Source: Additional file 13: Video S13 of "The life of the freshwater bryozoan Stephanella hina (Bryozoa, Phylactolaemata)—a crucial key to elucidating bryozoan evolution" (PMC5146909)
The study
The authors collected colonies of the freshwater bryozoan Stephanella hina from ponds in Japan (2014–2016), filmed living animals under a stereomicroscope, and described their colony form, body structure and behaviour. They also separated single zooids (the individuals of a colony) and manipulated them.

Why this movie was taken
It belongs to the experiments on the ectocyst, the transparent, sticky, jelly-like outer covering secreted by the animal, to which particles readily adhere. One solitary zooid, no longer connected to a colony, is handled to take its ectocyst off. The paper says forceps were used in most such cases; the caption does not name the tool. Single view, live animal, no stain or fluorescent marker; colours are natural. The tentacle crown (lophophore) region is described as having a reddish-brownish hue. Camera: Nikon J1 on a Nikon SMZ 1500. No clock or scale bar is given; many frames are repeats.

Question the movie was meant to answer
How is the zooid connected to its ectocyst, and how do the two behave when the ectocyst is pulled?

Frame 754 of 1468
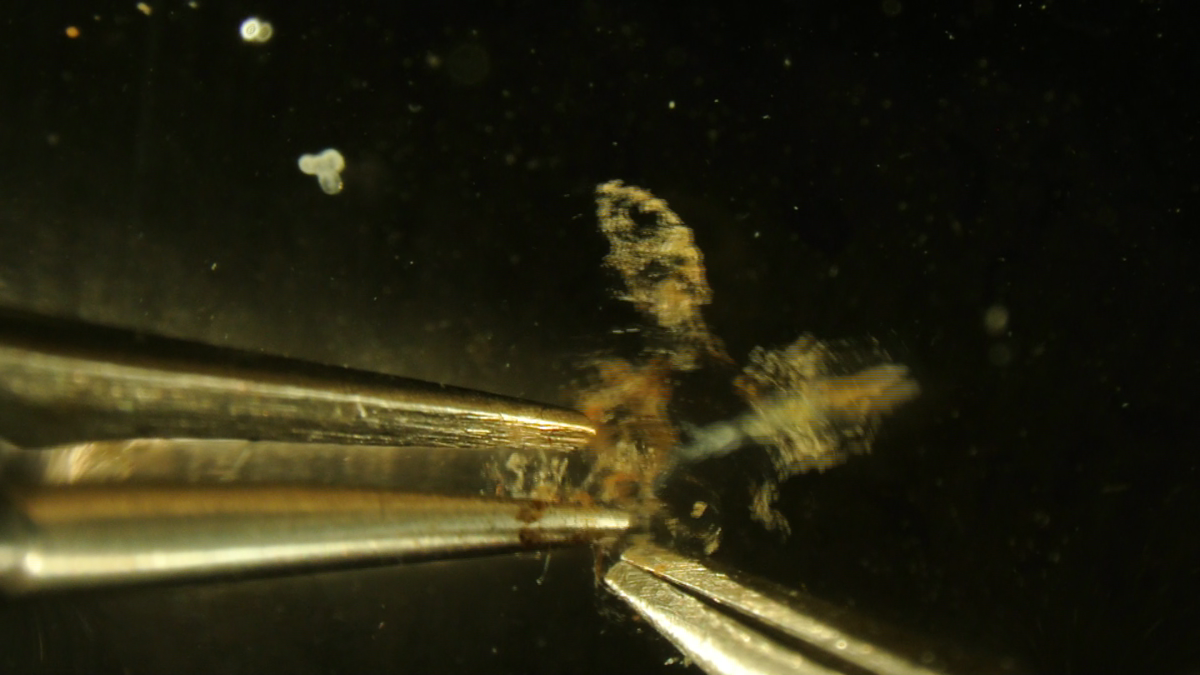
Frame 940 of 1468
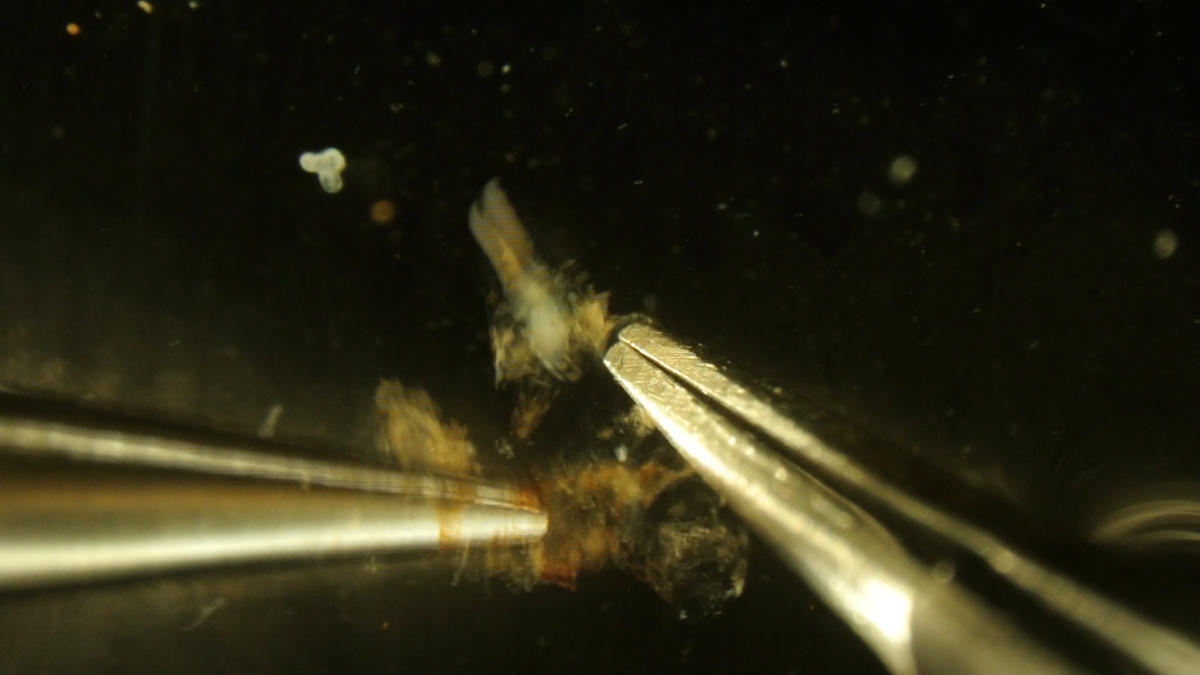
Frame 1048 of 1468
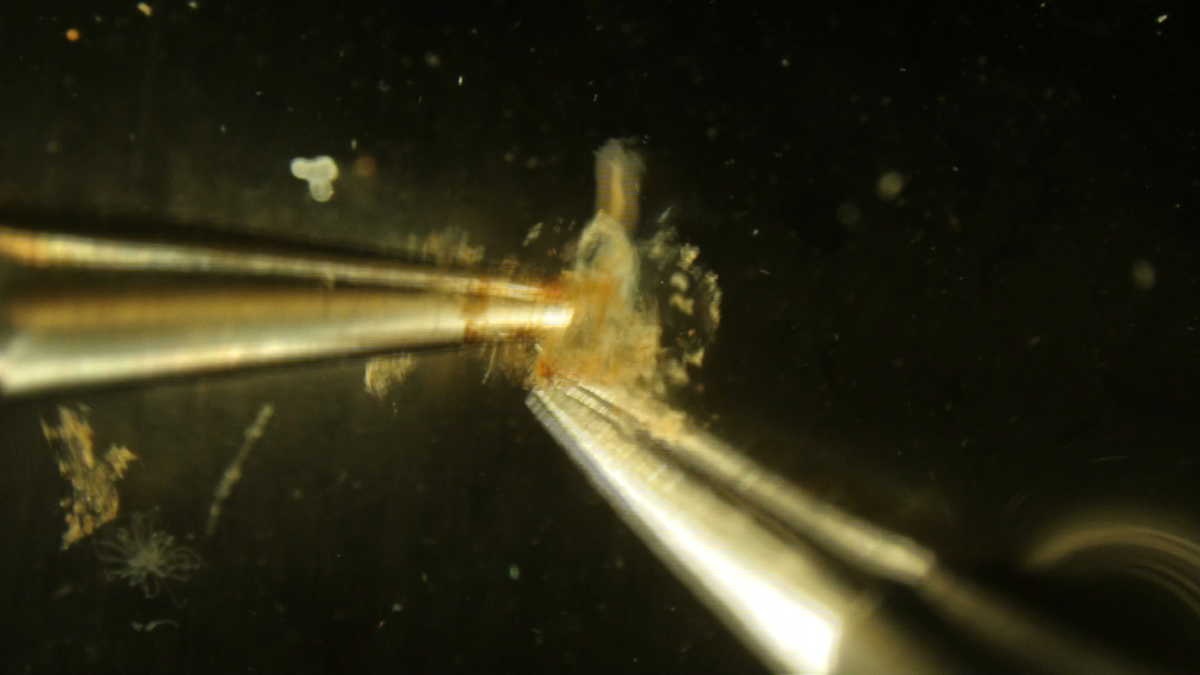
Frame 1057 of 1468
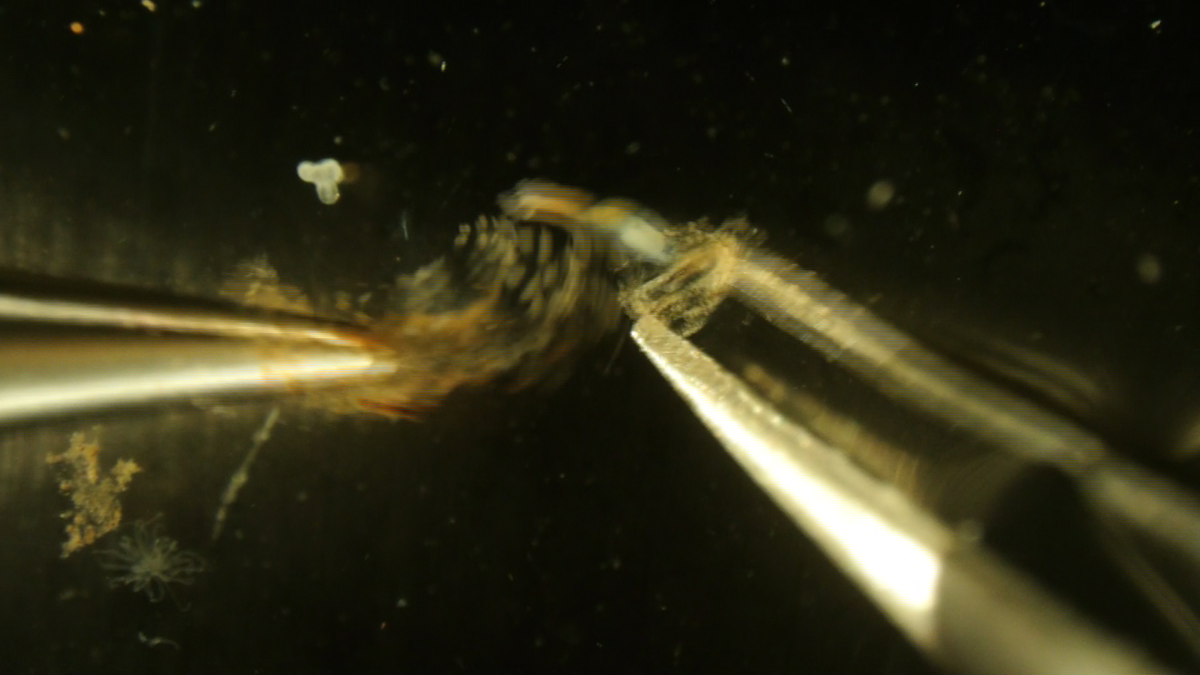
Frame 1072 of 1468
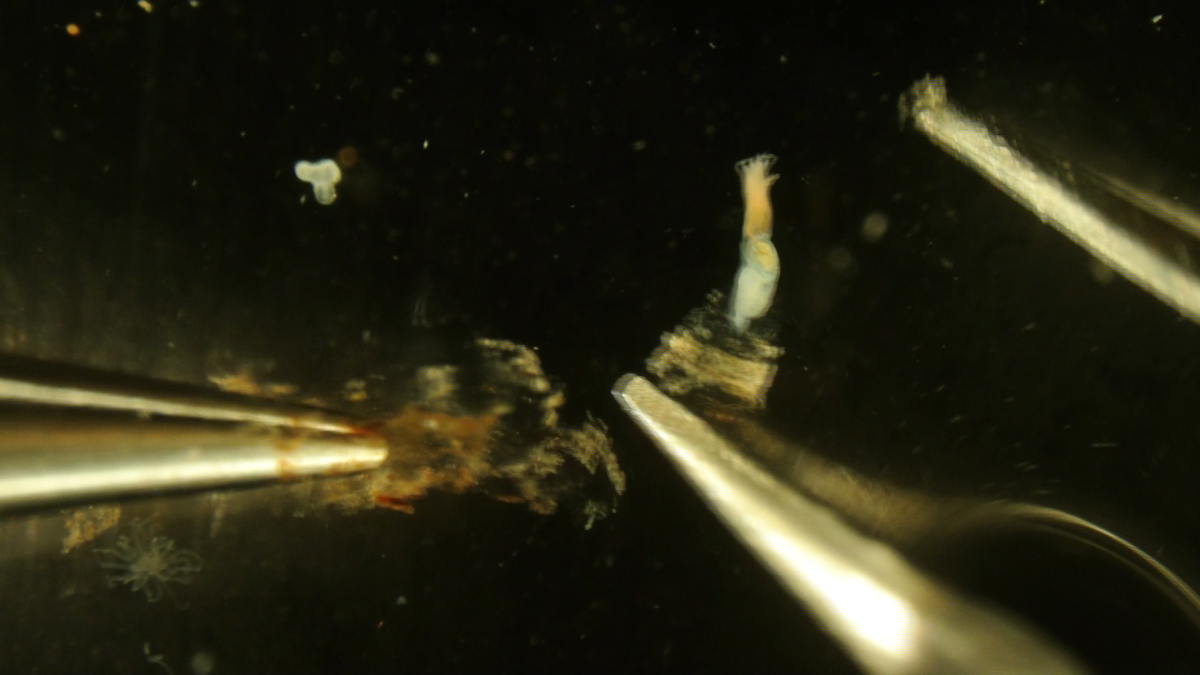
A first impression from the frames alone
The basal stalk thins to a thread, parts and leaves a tapered end with no visible spill. At 839 and 881 a pale stalk reaches toward the brown debris; at 923 it is gone and the body ends in a short free point. The notes place thinning and loss at about 889-895, with the tips apart. No plume of coelomic contents or collapse of the trunk is seen. This could be a preformed weak or closable neck, perhaps related to how Stephanella zooids separate from neighbours, or simply a stretched attachment pulling loose. Rapid sealing is a guess, since clear fluid would be invisible here.

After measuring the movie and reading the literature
Forceps pull a bryozoan's basal anchor apart
In the one animal filmed, the pale basal stalk tying it to its jelly tube is drawn into a thread during forceps handling, parts within a few frames and shrinks to a point; severing this anchor was the authors' aim, and the film cannot show whether anything leaked or sealed.

What cannot be tested comes first: without dye or sections, this film cannot say whether the stump leaked or closed, and it holds one parting in one animal.

A retracted Stephanella zooid sits in a loose jelly tube and is anchored to it at the base, where its retractor muscle starts. The first reader saw the stalk at this base thin, part and leave a point, and asked whether it was a preformed, sealable neck.

The parting is real. The main lobe of the stalk is about 22 px wide up to frame 886; at 889 it tapers to 8-10 px, and at 892 only a faint strand is left. At 895 the gap is empty, and it stays so to 925. Animal and debris are later apart, so this is not a fold behind the metal. The 892 strand may be partly blur.

Most likely the handling did it. Between 883 and 892 the tine and nearby debris move away while the trunk hardly follows, and the visible tips are open. One result does not fit simple recoil: at parting the trunk jumps 23 px toward the tool. A dragged cuff or a shortening base could explain that, but neither was tested.

Two details count in favour of a special neck. The base has a waist in the opening frames, and a 13-17 px notch at 844-886 lies near where the stalk later gives way. The base is also forked, and one prong is already free by 580, so release in this animal seems to come in two steps. But the waist could equally be stretched or contracted tissue, and the stalk withstood long pulling.

Absence of a visible plume is weak evidence, since expelled cells are faint even in the authors' expulsion film. The pale spot left on the debris is between debris and stalk in colour, so tearing and peeling both remain open. The stump's changing shape would suit a wall with longitudinal and circular muscle, an inference.

The source paper already gives the main fact: a cup-like basal site (Fig. 7) is the only anchor, the authors sever it on purpose, and zooids survive and feed. What is left is how the stalk looked while parting in one animal: a thread, a fork and a tapered stump. That is a detail of a known manipulation, not evidence for a detachment mechanism. Coelomic dye and stump sections would decide. Interest is low.

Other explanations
A. Preformed weak or closable neck (about 15%). For: waist at 4-28 and 844-886 near the later parting; fast parting; tapered stump. Against: it held through hundreds of frames of pulling; a waist is also what a stretched or contracted base would show; no septum or basal sphincter in the passages read of the 2020 histology. No test of weakness or closing was possible.
B. Crush or shear by the side of a tine (about 5%). For: stalk lies against the lower tine from 871. Against: tips open; the thinning is out in the gap.
C. Fold behind metal (under 2%): empty gap and later separation speak against it.
Within the main reading, clean peeling of the pad and true tearing of the wall are not distinguished. For tearing: thread, pale spot on debris. For peeling: no visible spill or collapse, one prong freed earlier without visible harm. Neither is decisive.

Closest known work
PMC5146909 (source, opened) is nearest: same manipulation, same anchor severed. It also cites ectocyst removal in Lophopus and detaching Fredericellidae zooids (originals not opened). Left over: only the details of how the stalk looked as it parted in one animal.
PMC7654017 (opened, passages): S. hina basal glandular pad with retractor origin, and longitudinal plus circular body-wall muscle, also in stolon-like parts. Supplies anatomy; no detachment test in the passages read.
Searches on wound closure, autotomy, fission and ectocyst removal gave no closer title; those hits were not opened.

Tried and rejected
My first reading that there was no narrow place before traction was wrong: a waist and a forked base are there, so I lowered the main explanation and raised the neck rival. Speck count as a leak test: confounded, with a poor positive control. Remnant colour: intermediate. S15's nippled, closed-looking base a day later says nothing about speed of closure. S6's broad base is a different, unpulled animal, so it cannot show that the waist is normal or abnormal. Exact parting frame and real time: not available.

